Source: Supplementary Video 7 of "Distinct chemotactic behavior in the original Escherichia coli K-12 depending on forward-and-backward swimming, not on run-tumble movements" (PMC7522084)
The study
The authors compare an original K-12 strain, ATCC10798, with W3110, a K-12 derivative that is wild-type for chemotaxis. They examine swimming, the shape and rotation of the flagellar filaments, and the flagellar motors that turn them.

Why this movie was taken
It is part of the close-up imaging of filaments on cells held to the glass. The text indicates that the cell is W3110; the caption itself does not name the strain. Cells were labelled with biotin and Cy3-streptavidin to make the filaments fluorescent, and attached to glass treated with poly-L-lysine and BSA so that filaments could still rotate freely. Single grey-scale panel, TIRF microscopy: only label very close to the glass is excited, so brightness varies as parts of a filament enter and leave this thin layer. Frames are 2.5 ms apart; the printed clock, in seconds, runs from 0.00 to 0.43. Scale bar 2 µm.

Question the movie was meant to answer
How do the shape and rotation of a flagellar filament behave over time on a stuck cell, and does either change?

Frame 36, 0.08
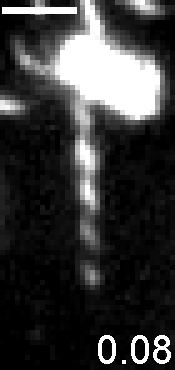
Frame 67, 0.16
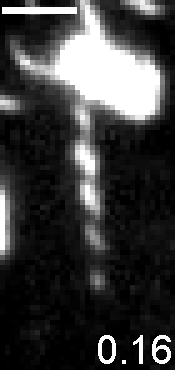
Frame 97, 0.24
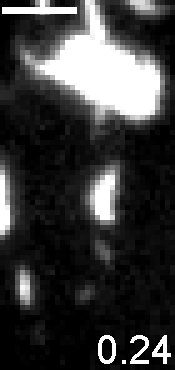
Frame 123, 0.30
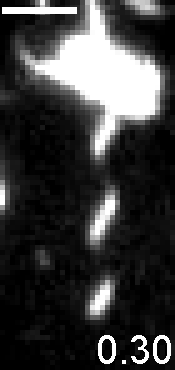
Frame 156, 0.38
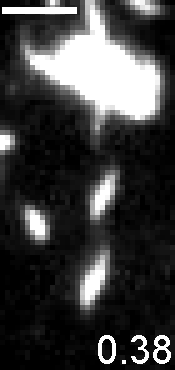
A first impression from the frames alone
The time needed for the shape change matches the number of motor turns needed to rewind the filament, so motor speed may set the pace. Seen: about four short-pitch turns of one slant (about 4.5 µm at 1.1 µm pitch) become about 2.4 turns of the opposite slant (about 5.4 µm at 2.2 µm pitch). The old outer turns hardly rotate when this begins. Inference: if the same side of the filament stays on the inside of the helix, changing from about four turns of one hand to about 2.4 of the other requires the base to turn about 6.4 times relative to the tip. At the roughly 90 revolutions per second measured before and after, that takes about 70 ms. The observed change takes about 90-95 ms (roughly 0.19-0.29), including a near-stall of about 15 ms. The match suggests that the subunits flip as fast as the motor supplies rotation and that their own switching is not limiting. The notes say the first turns go into unwinding the base but do not make this count. Hidden filament length and any tip rotation make the estimate approximate.

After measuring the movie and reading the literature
Bacterial filament's free end may counter-rotate while reshaping
In the one filament that could be counted, changing from a tight right-handed to a wide left-handed helix came with only about 4.4 slow turns at the base, and its unconverted outer part apparently turned about twice the old way, so the match between conversion time and free motor speed does not show that the motor sets the pace.

A bacterial flagellar filament can be a tight right-handed "curly" helix or a wide left-handed "normal" one. Changing hand has a geometric price: its ends must turn relative to each other by about the old plus the new number of turns. The first reader noticed that this price, paid at free motor speed, takes about 70 ms, near the observed 90-95 ms, and suggested that the motor sets the pace.

The missing tests come first. Motor speed was not varied, the tip is unmarked, and only one filament in one movie could be counted; none of three other movies gave a second countable event. Mechanism is therefore untested.

The shape change is real. Pitch goes from 1.08 to 2.29 µm with opposite slant, and rotation is 98-100 Hz before and 93 Hz after. The price is 6.8 ± 0.3 turns. Conversion runs from about frame 78 to 116, 95 ms.

The reader assumed the base speed; counting it changes the picture. Bright passages where the filament leaves the body give about 4.4 turns, at 34, 75, 53 and 50 Hz, then 89 Hz once conversion ends. The mean is 47 Hz; free speed would have given 8.7 turns. The count is stable at six of seven thresholds, but the rows nearest the body give one extra episode.

The rest of the turns appear at the other end. Between frames 78 and 95, old-form bands run outward by 2.1 pitches while the lowest lit point does not advance, and the tip region lights three separate times (two at the strictest threshold). Sliding would push the tip out by about 2.2 µm; the final advance is 0.8 µm, and no light appears beyond the old tip until faint signal in frames 97-98. A tip lifted off the glass would also be dark, so rotation is inferred. Base plus outer turns, about 6.5, meet the price; since geometry largely forces this, it is a consistency check. After conversion, base and tip counts agree, 14 and 14; before it, counting was poorer, 17 and 16.

So the time match does not show a motor supplying every turn at free speed. Subunit switching, drag of the kinked segment and glass contact all remain possible causes of the slowing.

Supplementary Fig. 3 plots this event, with the pause, the mixed-handed filament and the 100 ms. Supplementary Fig. 2 and Fig. 2 show steady rotation only. I found no turn count. The principle is, I believe, classical, but those papers could not be opened. Marking both ends at several motor speeds would settle it.

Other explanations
1. Motor-paced at free speed (first reader). For: 6.4-6.8 turns at 90 Hz = 71-75 ms, against 95 ms; near-stalls might account for the rest. Against: base 4.4 turns at 47 Hz mean. About 10%. A weaker form, a motor slowed by load setting the late phase (f95-116), stays about 40% possible. 
2. Subunit switching limits the pace and holds the motor back. For: 34 Hz first turn, about 50 Hz plateaus that end on completion. Against: drag of the kinked outer segment or brief glass contact (tip lit f99-112) would slow it too. About 30%; not separable here. 
3. Bands slid outward and the outer part did not turn. For: only parts near the glass are seen and the tip has no mark. Against: final advance 0.8 µm against 2.2 µm needed, contour 6.0 to 6.5 µm; no light beyond the tip until f97. About 20%. 
4. Hidden filament converts first, so true motor turns exceed 4.4. Not excluded for f69-92; unlikely after f93, when normal-form waves leave the body. 
5. Display, splice or aliasing: excluded. 
Rivals 2 and 4 and the weaker form of 1 can hold together with the best explanation, so the figures do not sum to 100.

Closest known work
Nearest opened: PMC7522084 (source; passages, Supp. Figs 2 and 3, Fig. 2). Same event, pause, mixed-handed filament, 100 ms. Left as new: the turn count, base slowing to about half speed, and outer-part turning, in one filament. 
PMC10739816 (opened): waveform transitions take less than about 0.5 s to propagate; no rotation count. 
PMC11853445 (opened, review): motor reversal switches handedness; no turn count in passages read; lists Ko et al. 2017 (model of polymorphic transformation of rotating flagella) and Ma et al. 2022. 
PMC5658443 (opened): same normal and curly pitches, but solvent-induced. 
PMC9021275 (opened): reversal model with a fixed left-handed helix. 
PMC3605589 (abstract only): structural theory of forms. 
Not opened, from memory or reference lists: Macnab & Ornston 1977, Hotani 1982, Turner et al. 2000, Darnton et al. 2007 (last two tried, not in the open collection). I believe the need for relative rotation is established there and do not claim it as new.

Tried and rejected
Tip turns after f96 (dims, hooks, swings; direction ambiguous). Pre-switch counting as a control (17 base, 16 tip, failed mid-row count); the post-switch 14 and 14 was used. Video 6 turns (leaves the lit layer). Further countable transitions in Videos 5 and 11. A search for light beyond the old tip to catch sliding: none in f84-95, faint in f97-98, and blind to a lifted tip. Ten searches found no kinetic study.

